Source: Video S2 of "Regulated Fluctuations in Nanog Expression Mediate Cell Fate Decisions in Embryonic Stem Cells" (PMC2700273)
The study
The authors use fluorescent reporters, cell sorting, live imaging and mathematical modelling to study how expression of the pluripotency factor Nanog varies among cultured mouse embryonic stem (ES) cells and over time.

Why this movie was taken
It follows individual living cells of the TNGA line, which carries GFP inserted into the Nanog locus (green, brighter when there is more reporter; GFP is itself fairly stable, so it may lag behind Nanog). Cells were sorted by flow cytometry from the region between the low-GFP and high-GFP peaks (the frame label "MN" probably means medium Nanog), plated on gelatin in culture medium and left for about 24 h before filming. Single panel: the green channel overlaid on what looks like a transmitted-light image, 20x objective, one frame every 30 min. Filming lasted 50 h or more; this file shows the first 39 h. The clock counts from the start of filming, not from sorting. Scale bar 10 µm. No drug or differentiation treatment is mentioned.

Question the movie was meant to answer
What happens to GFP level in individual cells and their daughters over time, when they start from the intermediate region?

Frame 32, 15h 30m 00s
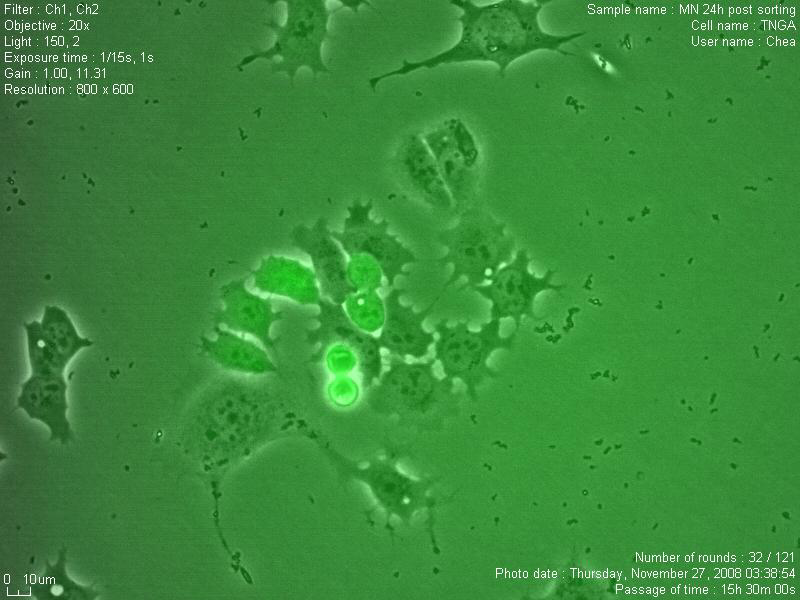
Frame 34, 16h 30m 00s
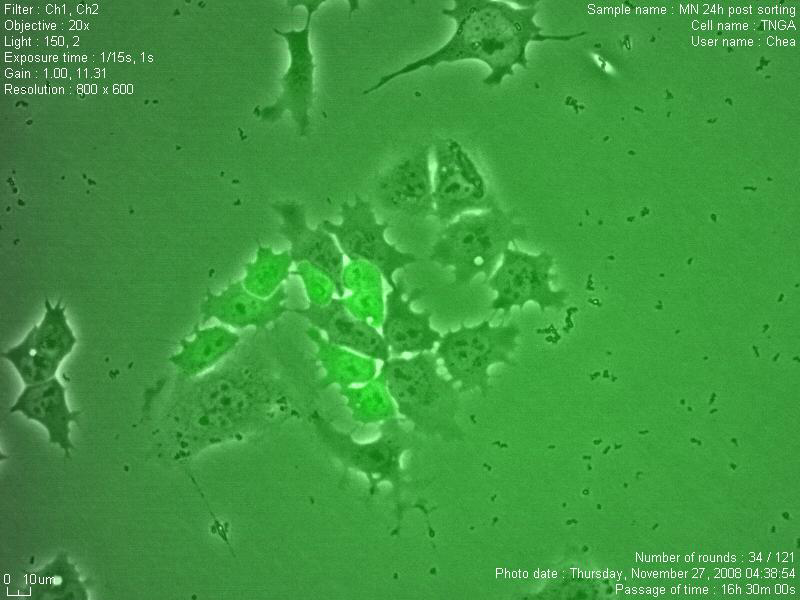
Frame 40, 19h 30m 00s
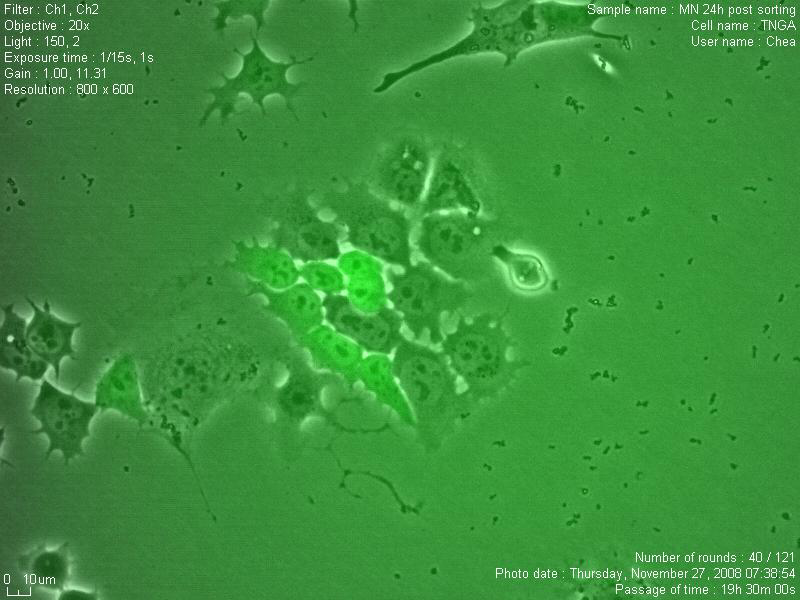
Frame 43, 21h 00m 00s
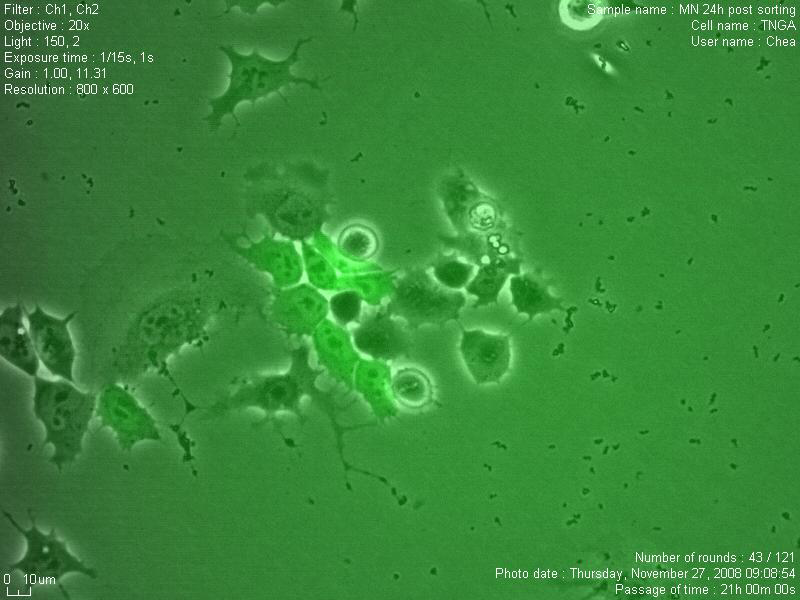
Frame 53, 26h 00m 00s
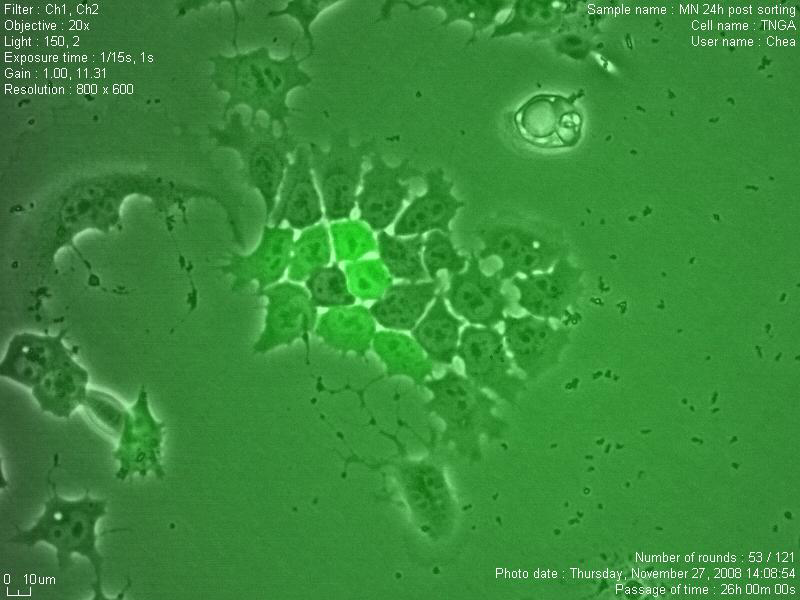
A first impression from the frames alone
The GFP-positive cycle lengthens in the second generation and is longest in the cells that accumulate most reporter. Frames: the first sisters cycle in about 13 to 15 h, but the second positive cycle spans about 14 to 23 h, longest in the brightest pair, while low lineages keep about 12 to 13 h. Inference: either a slow cycle lets stable GFP accumulate, or a high Nanog-locus state slows the cycle, or excitation light stresses GFP-bearing cells selectively. The low cells receive the same light and act as a partial control. The modest positives also slowed while losing GFP, so GFP content alone does not explain the delay.

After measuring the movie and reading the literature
Reporter-bright stem cells divide more slowly here
In one small stem-cell colony, 7 of 8 timed cells carrying the green Nanog reporter took longer to divide (16.5 to about 24 hours) than any of 8 dim neighbours (about 11 to 15 hours), but a general slowing between generations and a steady link to brightness are not shown.

What could not be tested comes first. There is no light-dose series, no constitutive-GFP line and no cycle-phase reporter, so cause is open. The claim that the positive cycle lengthens in the second generation is testable in 5 of 8 cells: 4 agree, all from one founder, and 1 disagrees.

Mouse ES cells sorted for intermediate Nanog reporter formed one mixed colony of three GFP-positive founders and four dim ones. I traced divisions by rounding and cytokinesis. One positive founder divides at 1 h and its daughters 13.5 and 15 h later. The other two positive founders are already spread at frame 1 and divide at 15 and 15.5 h, so their cycles were longer than that. In the next generation all eight positive cells can be timed: 14.5, 16.5, 16.5, 17, 17.5, 20, and about 23.5 and 24.5 h. The last two are the brightest sisters.

The dim founders divide at 9-10 h. Seven of their eight daughters divide within 10-13.5 h however parents are paired; the eighth took about 15 h, after hours rounded up. A later dim wave shows no slowing. Two dim cells in a neighbouring colony took 13.5-14 h.

Thus 7 of 8 positive cells were slower than all 8 dim neighbours, and family means do not overlap (4 vs 4, p = 0.029). That is seen. A dose effect is not: brightness and cycle length correlate weakly (0.56, 0.56, 0.31; none significant), and without the brightest pair the correlation vanishes or reverses (0.12, -0.01, -0.87). One 20 h cell was fading.

Stable GFP accumulating in slow cells is not sufficient, since slow cells also lose reporter. Selective light damage remains open: in Video S1, 2 of 2 brightest cells are undivided beyond 16 h, but they round up at about 12-13 h and stay round, while 4 dimmer cells divided in 10.5-12.5 h. That may be arrest rather than slow cycling.

The source paper's Fig 5B uses this movie for diverging reporter levels; searched passages say nothing of cycle length. The nearest paper I opened links another reporter, Hhex, to cycle length. Cannon et al. 2015, cited there but unavailable to me, reports, as I recall, that cycle time rises with Nanog reporter. One modelling paper cites the opposite sign.

Verdict: a small, real difference within one colony, probably an example of a known relation; the generation and dose claims are not established. Low interest.

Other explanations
1. Light or culture stress acting more on GFP-bearing cells, about 25%; untested. For: fluorescence exposure every 30 min (1 s on the frame label); S1's 2 brightest cells round and do not divide; the brightest pair is slowest. Against: dim A1b takes 20 h; the A2 pair does divide, giving four cells; a delayed mitosis also struck a low cell.
2. Slow cycling comes first and stable GFP simply accumulates, about 15%. For: the A2 pair gains reporter over its long cycle. Against: A1b and C2 lose reporter during 20 h and 17 h cycles, so a long cycle is not sufficient.
3. Chance or inherited cycle length in a few families, or position in the colony, about 10%. For: sisters and cousins correlate in cycle length in ES cells (PMC9417417); only 4 families per side. Against: family means do not overlap.
4. Tracking or display artefact, <3% for the main difference: divisions are visible by rounding and cytokinesis, and 7 of 8 low cells are bounded at 13.5 h or less without any pairing.

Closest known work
Nearest paper opened: PMC9417417. Time-lapse of mouse ES cells: Hhex-low cells divide faster than Hhex-high (14.67 vs 17.33 h), with sister and cousin correlation. Same: reporter state linked to cycle length. Differs: Hhex reporter, defined medium, large numbers.
Nearest paper NOT opened: Cannon et al. 2015, Development, 'Multiple cell and population-level interactions with mouse embryonic stem cell heterogeneity'. Not found in the open collection; its existence is confirmed by citations in PMC9417417 and PMC6541595. From memory, its abstract says cycle time increases with Nanog reporter expression. This is the basis of my 'already known' label and remains a lead, not read here.
PMC5543144, opened: cites an earlier model in which Nanog correlates positively with proliferation in serum/LIF, the opposite sign; measures slower growth in 2i/LIF.
PMC6541595, opened: cycle phases shorten on exit from the ground state.
PMC3708867, opened: assumes equal proliferation across Nanog allelic states.
PMC8353490, opened: no keyword match.
What is left as new: only the within-family slowing in one founder's lineage (2 mothers, 4 daughters), without a cause.

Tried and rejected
Brightness scaling as a cause of apparent delay: background steps exist, but divisions are morphological. Saturation: no clipped pixels in sampled patches. A graded GFP-cycle relation: not supported (0.56, 0.56 and 0.31, all p>0.1; without A2 0.12, -0.01 and -0.87). Video S1 as a clean replicate: rejected because its brightest cells round up without dividing. The first reader's 'low cells 12-13 h': widened to 11-13.5 h plus one delayed mitosis. 'All GFP-positive lineages lengthen': rejected, as B1 does not and three cells are untestable.

